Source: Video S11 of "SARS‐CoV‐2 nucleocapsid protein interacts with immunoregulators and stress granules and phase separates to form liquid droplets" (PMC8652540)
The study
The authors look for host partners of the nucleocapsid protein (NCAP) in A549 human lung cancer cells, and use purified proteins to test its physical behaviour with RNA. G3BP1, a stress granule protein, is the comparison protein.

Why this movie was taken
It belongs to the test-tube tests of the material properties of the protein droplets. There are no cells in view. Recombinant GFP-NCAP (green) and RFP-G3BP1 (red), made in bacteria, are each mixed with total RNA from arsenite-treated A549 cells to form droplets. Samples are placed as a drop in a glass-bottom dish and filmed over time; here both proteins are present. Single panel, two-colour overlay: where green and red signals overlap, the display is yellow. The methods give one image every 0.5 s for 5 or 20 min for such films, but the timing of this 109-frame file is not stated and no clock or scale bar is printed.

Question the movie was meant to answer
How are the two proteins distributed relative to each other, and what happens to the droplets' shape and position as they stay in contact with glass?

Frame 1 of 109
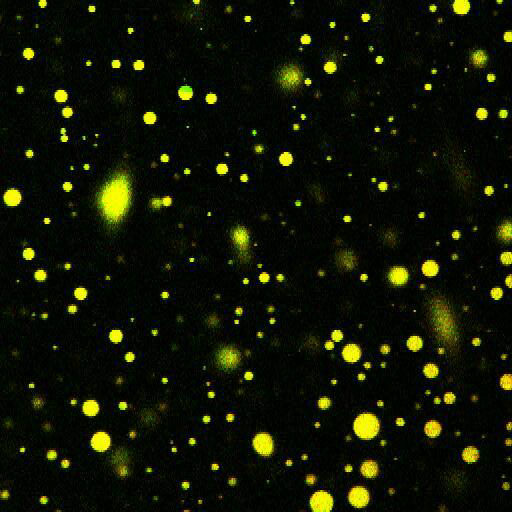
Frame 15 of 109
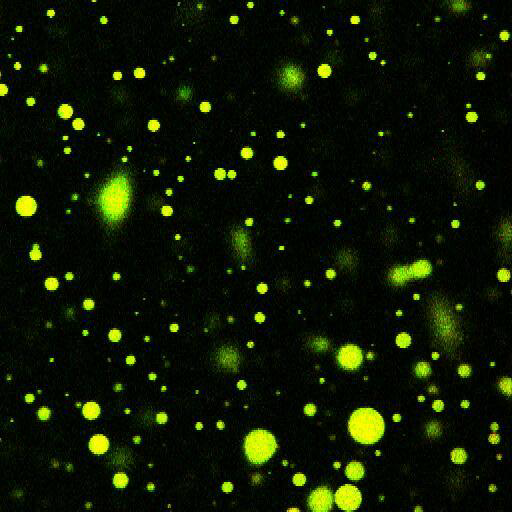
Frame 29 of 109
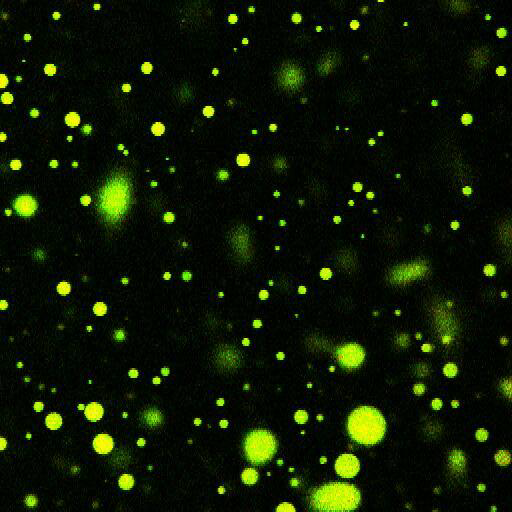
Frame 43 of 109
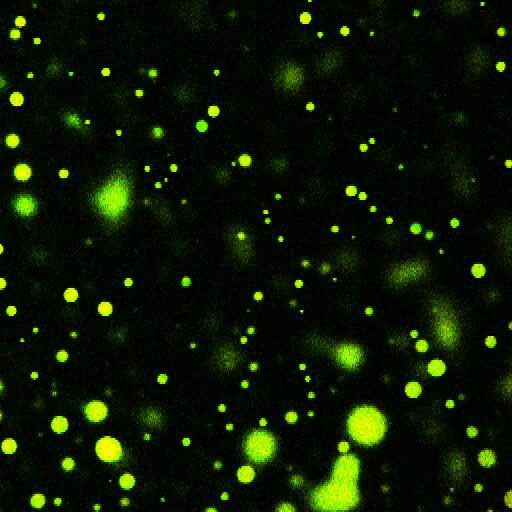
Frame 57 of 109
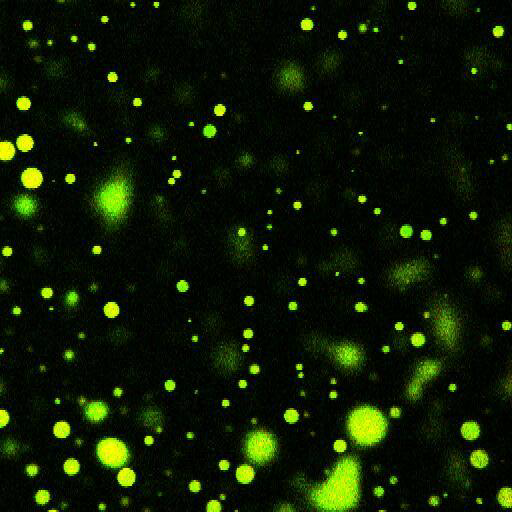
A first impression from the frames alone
One two-part droplet keeps a G3BP1-poor side through landing and to the end. In frame 1 a round droplet has a straight internal boundary with a G3BP1-poor upper cap. By frame 7 nearly all of it looks NCAP-dominated. It then fades in place. When focus returns to the glass layer, the patch there is still poorer in G3BP1 than its neighbours, and the notes measure a lower G3BP1-to-NCAP ratio on its upper side in unsaturated late frames (about 0.4 against 0.55). A fully mixed liquid should erase such a difference, as necks elsewhere fill within a few frames. Inference: it holds two coexisting phases (for example with different RNA content), or two droplets adhered without exchanging contents. It is a single case. The straight edge lies along the scan direction, so the first frames alone are weak evidence; the late persistence is stronger.

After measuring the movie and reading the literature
One droplet keeps two unmixed halves throughout
In a test-tube mix of a coronavirus RNA-binding protein and a human stress-granule protein, one round droplet has a half poor in the human protein at the start of the film, and the patch at the same place on the glass is still poor on that side at the end, for a reason the film cannot settle.

First, the limits. This is one droplet. The one independent two-protein movie, S6, has no such droplet, and the same test finds 94% of artificially halved droplets there. Cause and mechanism are untested: there is no recovery test, RNA stain, z-stack, known frame interval or observed joining.

The authors mixed fluorescent droplets of the viral nucleocapsid protein with droplets of G3BP1 and reported that the two colocalize. If both were freely mixing liquids, a droplet made by joining two unlike ones should soon have one composition.

In frames 1-5 a round, motionless droplet has a lower half with normal G3BP1 signal and an upper half with about half as much. The first reader worried that the straight edge followed the scan lines. It does in frame 1, but it is tilted in frames 2-5. The two colours are registered to a twentieth of a pixel, and no other droplet in those frames comes close to this asymmetry. The boundary is real.

The droplet then loses focus. When the glass layer returns to view, a broad round patch lies at the same place, poor in G3BP1 on the same side. In the last fifteen frames its ratio slope is the largest of 86 patches, with background-corrected values of 0.44 and 0.59. The direction agrees in all nine time blocks, but a control patch shows false slopes out of focus, so continuity rests mainly on the two end points. No sharp object came within about 8 pixels of it, while the same detector follows a known landing elsewhere. Small or out-of-focus arrivals are not excluded.

A second, weaker case exists. A free G3BP1-poor droplet later lies against a normal patch, and the two lobes differ at the end. They may simply not be joined.

The best explanation is that a poor and a normal droplet joined before filming and their contents did not equalise although the outline rounded. Unequal starting droplets are expected if preformed droplets were mixed, as for Fig. 6C. Slow mixing and two coexisting phases cannot be told apart; the contrast does not visibly shrink, which leaves the second open.

Videos S9 and S10 are the two channels of this same recording. The passages and figures examined do not mention or show a two-part droplet. Janus-like protein-RNA droplets from mixed preformed droplets are known, and nucleocapsid forms separate compartments with M protein. What is left as new is one droplet of this mixture, seen before and after wetting.

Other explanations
1. Two stable coexisting phases (about 30%). For: sharp early edge, round outline, contrast not lost. Against: 84 of 86 late patches have a ratio slope below 0.10, and S6 shows none.

2. Scan-line or channel-shift artefact (under 3%). Against: tilted edge in frames 2-5, neighbours uniform, 0.05 px registration, same side poor at the end.

3. Partial bleaching before filming (about 5%). For: flat edge in frame 1, red fading across the field. Against: late green is also lower on the poor side (about 130 against 176), neighbours are yellow, free poor droplets occur. It would also need immobile protein.

4. A later G3BP1-rich landing made the late asymmetry (about 5%). Against: same side in every block, no sharp object came within about 8 px. Not excluded: objects under 15 px area or landings out of the focal plane.

5. Interface tilt with colour-dependent focus. It may explain why the droplet looks nearly all green by frame 7, and can give false slopes out of focus. It does not explain the sharp frame 1 edge.

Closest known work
NEAREST, OPENED: PMC7870978 (passages). Separately formed FUS and peptide-RNA droplets, mixed 1:1, form Janus-like two-lobed droplets; multiphase patterns there are stable for over 24 h. Same: mixed preformed protein-RNA droplets, two compositions in one body. Left as new: only that one droplet of the NCAP, G3BP1 and RNA mix shows it, in a round outline, before and after wetting.

PMC7820290 (opened, passages): N with M protein and RNA forms mutually exclusive compartments with very slow dynamics; N condensates in cells recruit G3BP1. Differs: M rather than G3BP1, core-shell.

PMC8368218 (opened, passages): N inhibits RNA-driven G3BP1 droplets; no two-part droplets in the passages read.

Abstracts only: PMC8514506, PMC8553124, PMC11788481 (viscoelastic fusion, asymmetric N-RNA condensates, arrested coalescence).

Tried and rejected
Scan-line artefact: rejected, the boundary tilts. Channel misregistration: rejected. Frame-wide colour gradient: rejected against 86-94 late patches. Later landing: not seen, with a working control. Low sensitivity as the reason for the S6 negative: rejected for a sharp implanted step (94% detected at slope 0.40), though the implant was not blurred. Middle-frame slopes as proof of continuity: rejected, because a control patch shows false slopes out of focus. Candidates at (72,119) and (411,228): not counted, changing or dim signal. Patch (398,228): weak late difference (0.595 against 0.505), suggestive only. Field-wide red fading (median R/G 0.95 to 0.71) is real but does not separate the halves.

